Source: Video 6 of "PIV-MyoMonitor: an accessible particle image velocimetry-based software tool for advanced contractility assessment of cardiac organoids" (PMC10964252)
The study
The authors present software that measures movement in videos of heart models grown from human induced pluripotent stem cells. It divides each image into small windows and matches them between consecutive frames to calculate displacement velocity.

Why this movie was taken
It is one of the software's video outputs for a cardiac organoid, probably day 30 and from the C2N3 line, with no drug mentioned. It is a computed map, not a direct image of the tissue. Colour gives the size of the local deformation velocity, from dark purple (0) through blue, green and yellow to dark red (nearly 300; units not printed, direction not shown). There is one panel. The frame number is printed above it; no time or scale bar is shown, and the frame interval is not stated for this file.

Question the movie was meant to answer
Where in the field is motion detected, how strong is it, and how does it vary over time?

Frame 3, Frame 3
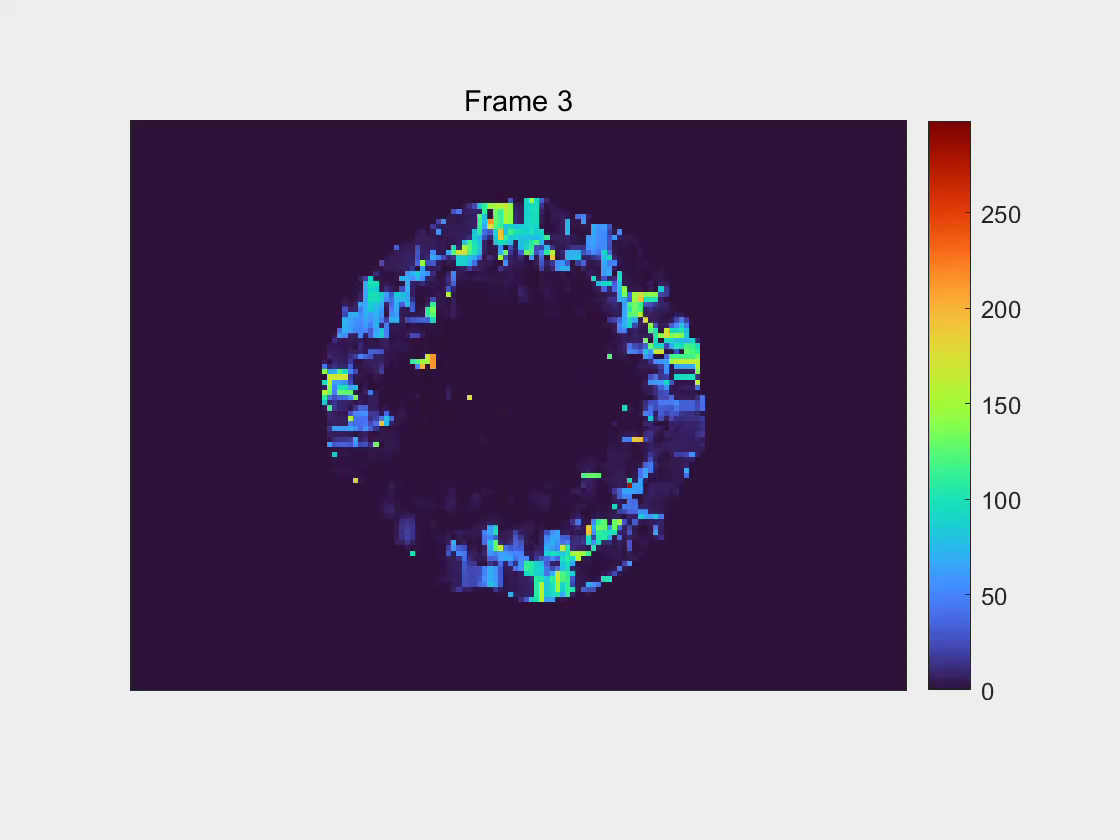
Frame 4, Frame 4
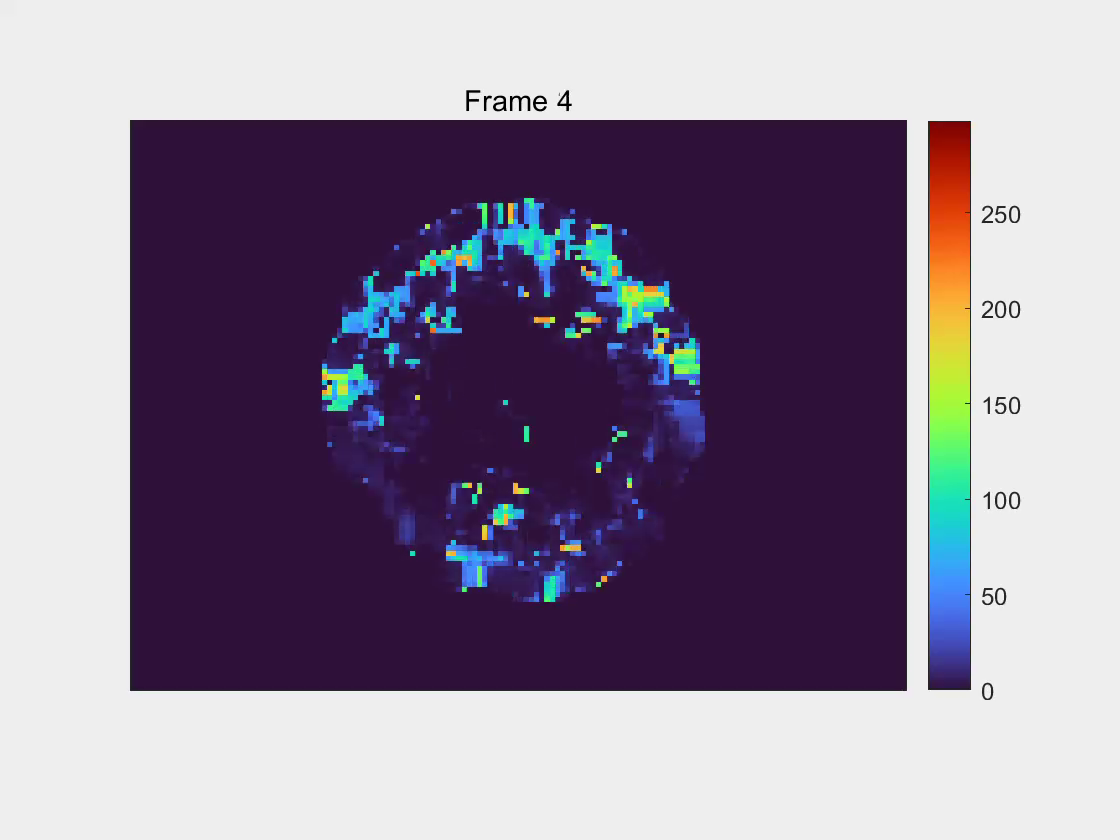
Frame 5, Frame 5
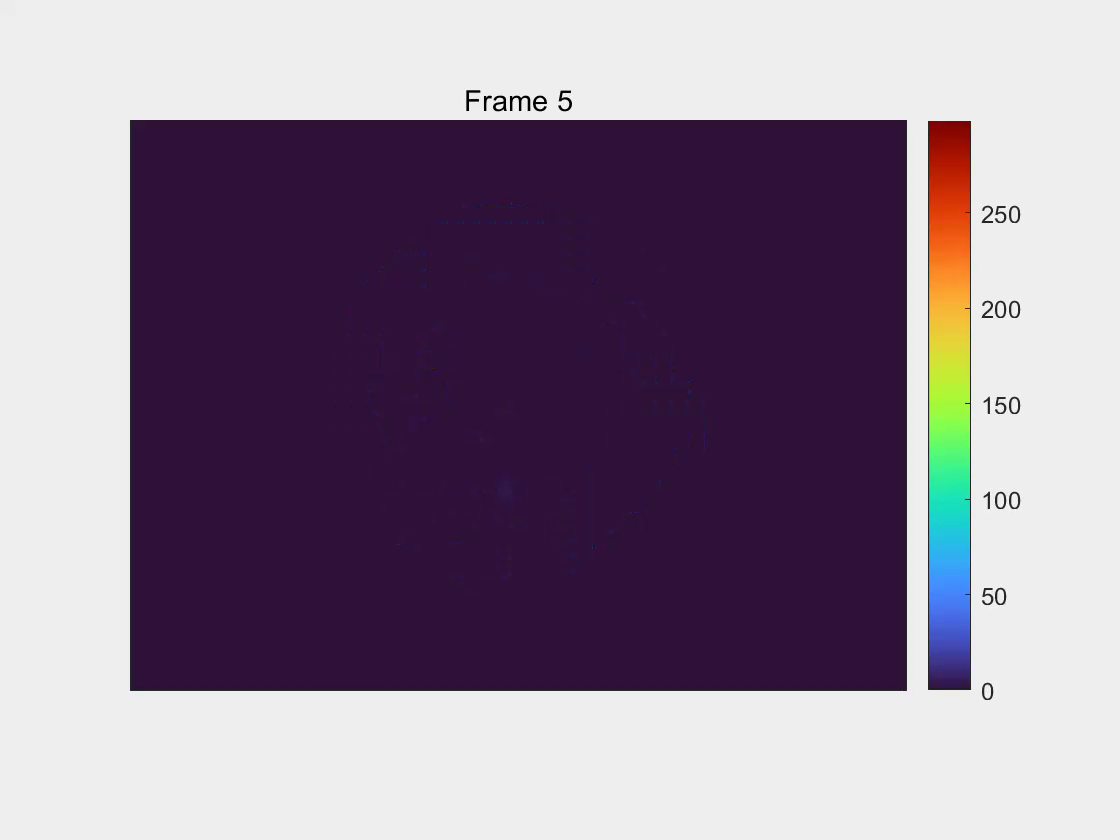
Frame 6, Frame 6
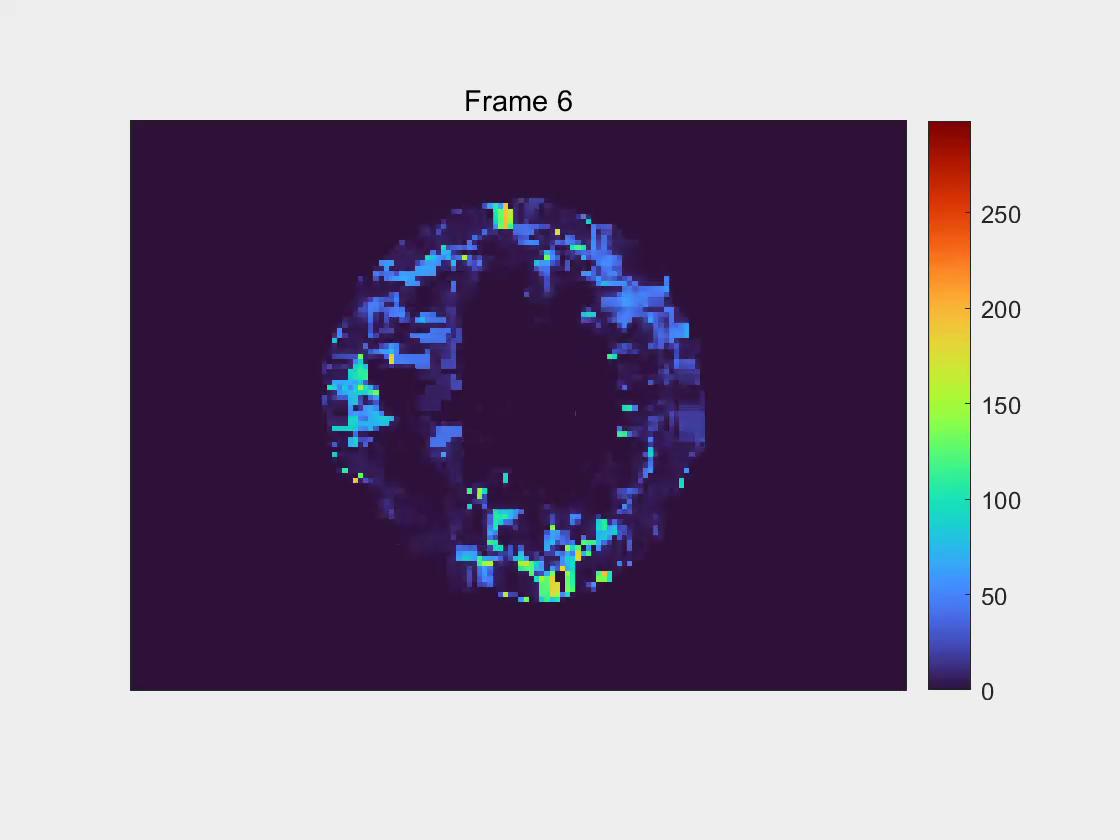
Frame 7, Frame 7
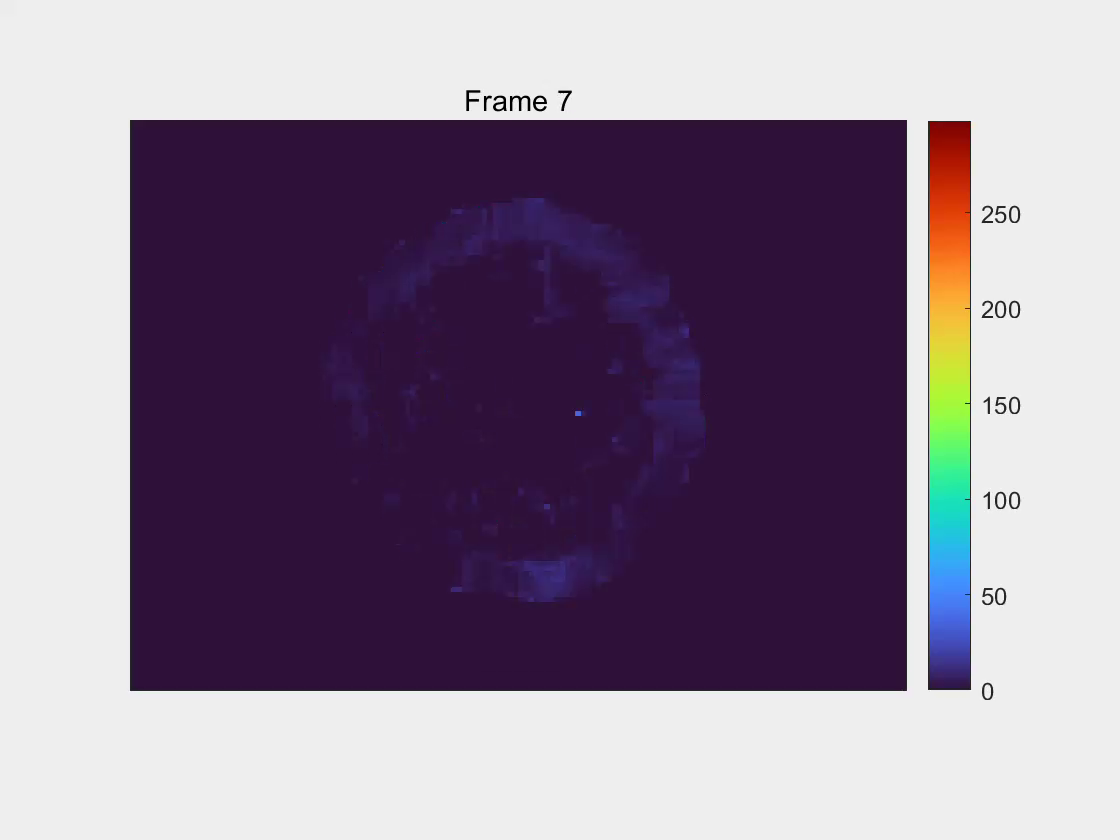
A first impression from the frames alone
Each beat follows a curved swing, with different parts of the rim leading and a shorter way home. Frames: at onset (3, 13, 23) much of the rim moves together. One step later (4, 14, 24) the upper-right shoulder strengthens to windows above 200, while the lower-right rim falls almost to zero. On recoil (6, 16, 26) the shoulder reads only about 40-70 and the bottom is among the fastest tissue. The earlier notes report that the matching bright-field outline confirms the uneven motion, turns direction mid-beat and changes area by well under one percent. Knowledge: a radially uniform, freely floating ball should move inward and outward along the same path. Inference: the beat looks like a rotating or rocking loop. Off-centre muscle, uneven stiffness, a support at the lower left, or activation of one region after another could guide it. A loop that repeats over three beats could be a mechanical fingerprint of muscle layout, which a speed-only map discards.

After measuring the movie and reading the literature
Beating heart organoid swings sideways, then up
In one film of a lab-grown ball of human heart tissue, all five beats swing the ball sideways and then up rather than simply squeezing it, and the one beat caught halfway home was returning by a different route, which a speed-only map cannot show.

The organoid is a dark ball about 220 panel pixels wide, beating nearly once a second. Its speed map brightens at the rim twice on the way into a beat and once on the way out. Decoding the colours confirmed the reader's pattern in all three named beats: the upper right speeds up in the second step, the lower right drops to a quarter or half (not to zero), and on recoil the bottom is fastest.

Speed has no direction, so I tracked twelve rim patches in the matching bright-field film, Video7. The ball moves left about two pixels, then swings up while turning about 0.6 degrees, then goes home. The outline's centroid traces the same route while area changes by at most about 0.5%. The closed polygon is clockwise in 5 of 5 beats, in 11 of 12 patches.

Two limits come first. About every third frame repeats the one before, so the dark map in mid-beat is a repeated picture, not a rest. And beats 1-3 are caught at the same phase, with the return jumping home within one image. Beats 4 and 5 are caught at other phases: outward frames 33 and 43 follow the leftward direction, and returning frame 36 follows the upward one. The bent way out is therefore firm. The different way home rests on one image in one of five beats; late relaxation points equally to both directions and does not decide it.

Does it generalise? Not reliably. Of three other organoids, Video14 loops one way in 5 of 5 beats (8-9 of 12 patches), Video3 only weakly and in the other sense, and Video15, the best sampled, has no body loop, though its patches loop in opposing senses.

Cause is untested. Off-centre or sequential contraction fits; the lower-left contact is not a fixed pivot, but a sloping well, drag and out-of-plane rocking remain possible. Rotating the organoid, calcium imaging and faster film are needed and could not be run here.

The paper displays vectors (Video5) and speed traces (Figure 2B) but, in the text read, no loop, and it computes force as if displacement were radial shrinkage. This film shows mostly non-radial motion, a practical warning. The nearest opened paper already reports a beat-conserved hysteresis loop on whole hearts and warns against low frame rates. What is left as new is one organoid's rim doing something similar: a real but modest new case of a known kind.

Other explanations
1. Repeated source frames or sampling alias make the bend (about 3%): repeats are real, but counting them once leaves A, B and rest non-collinear. Alias could still hide a retraced return in 4 of 5 beats.
2. Image-matching errors or codec refresh (about 3%): core specks in heatmap frames 9, 18, 27, 36 come every nine frames and look like codec refresh (inference), but rim tracking, outline centroid and heatmap agree.
3. Support, well slope or drag as main cause (about 30%): the 210-degree patch, next to debris, moves oppositely in x (+1.5,+1.2 against the body's -0.7,+1.35), so it is not pinned; the instantaneous centre from the frame-5 fit lies just outside the right/upper-right rim, not lower left (inference from a check, ignoring strain). A sloping wall or viscous drag is not excluded.
4. Sequential activation: lower right does most of its motion in step 1 while other parts turn in step 2. Consistent, but no voltage or calcium data, and two to three distinct images per beat cannot time a wave.
5. Out-of-plane rocking: a 2D silhouette cannot exclude it; area change even differs in sign between methods (affine +0.2%, outline -0.1 to -0.4% at frame 5).

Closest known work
Nearest: PMC5387404 (opened, passages): tracking of a marker on beating hearts finds a well-conserved contraction-relaxation trajectory each beat, 'a kind of hysteresis loop' attributed to viscoelasticity; it also warns that 25 fps or less loses trajectory by aliasing. Same: beat-conserved loop. Left as new: only that a similar bent swing, with area nearly unchanged, is seen at the whole rim of an unanchored-looking organoid.
PMC7511828 (opened, one passage): in iPSC cardiomyocyte sheets contraction starts at the paced region and motion direction varies with pacing site; a flat sheet, not a ball.
PMC10799933 (opened, passages): compares tracking programs on cardioids; no loop in the passages seen.
PMC5618030, PMC13492994, PMC10965069 (not opened; titles/abstracts only): organoid beat tracking; displacement, synchrony and heterogeneity in microbundles.

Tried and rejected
Dark mid-beat frames as a true turnaround: rejected, they are repeats (in beat 5 the stop falls mid-swing, 43=44). Loop as a product of repeats: rejected for the outward bend; for the return, only frame 36 decides. Lower-left pinned pivot: not supported. Affine motion alone: leaves about half the RMS unexplained. Universality: came out against. Video15, with about ten distinct images per beat, has small body motion (0.75 px) and patches looping in both senses (6 vs 5); Video3 turns the other way, weakly (compactness 0.17-0.37), and two of its three beats do not close well; Video14 has 2-3 of 12 patches turning the other way. In the main organoid 1 of 12 patches does not share the sense, and beat 4 has the smallest loop (area -0.56 against about -1.0). Single-window heatmap maxima (200-280) were not used: they look clipped or outlying.

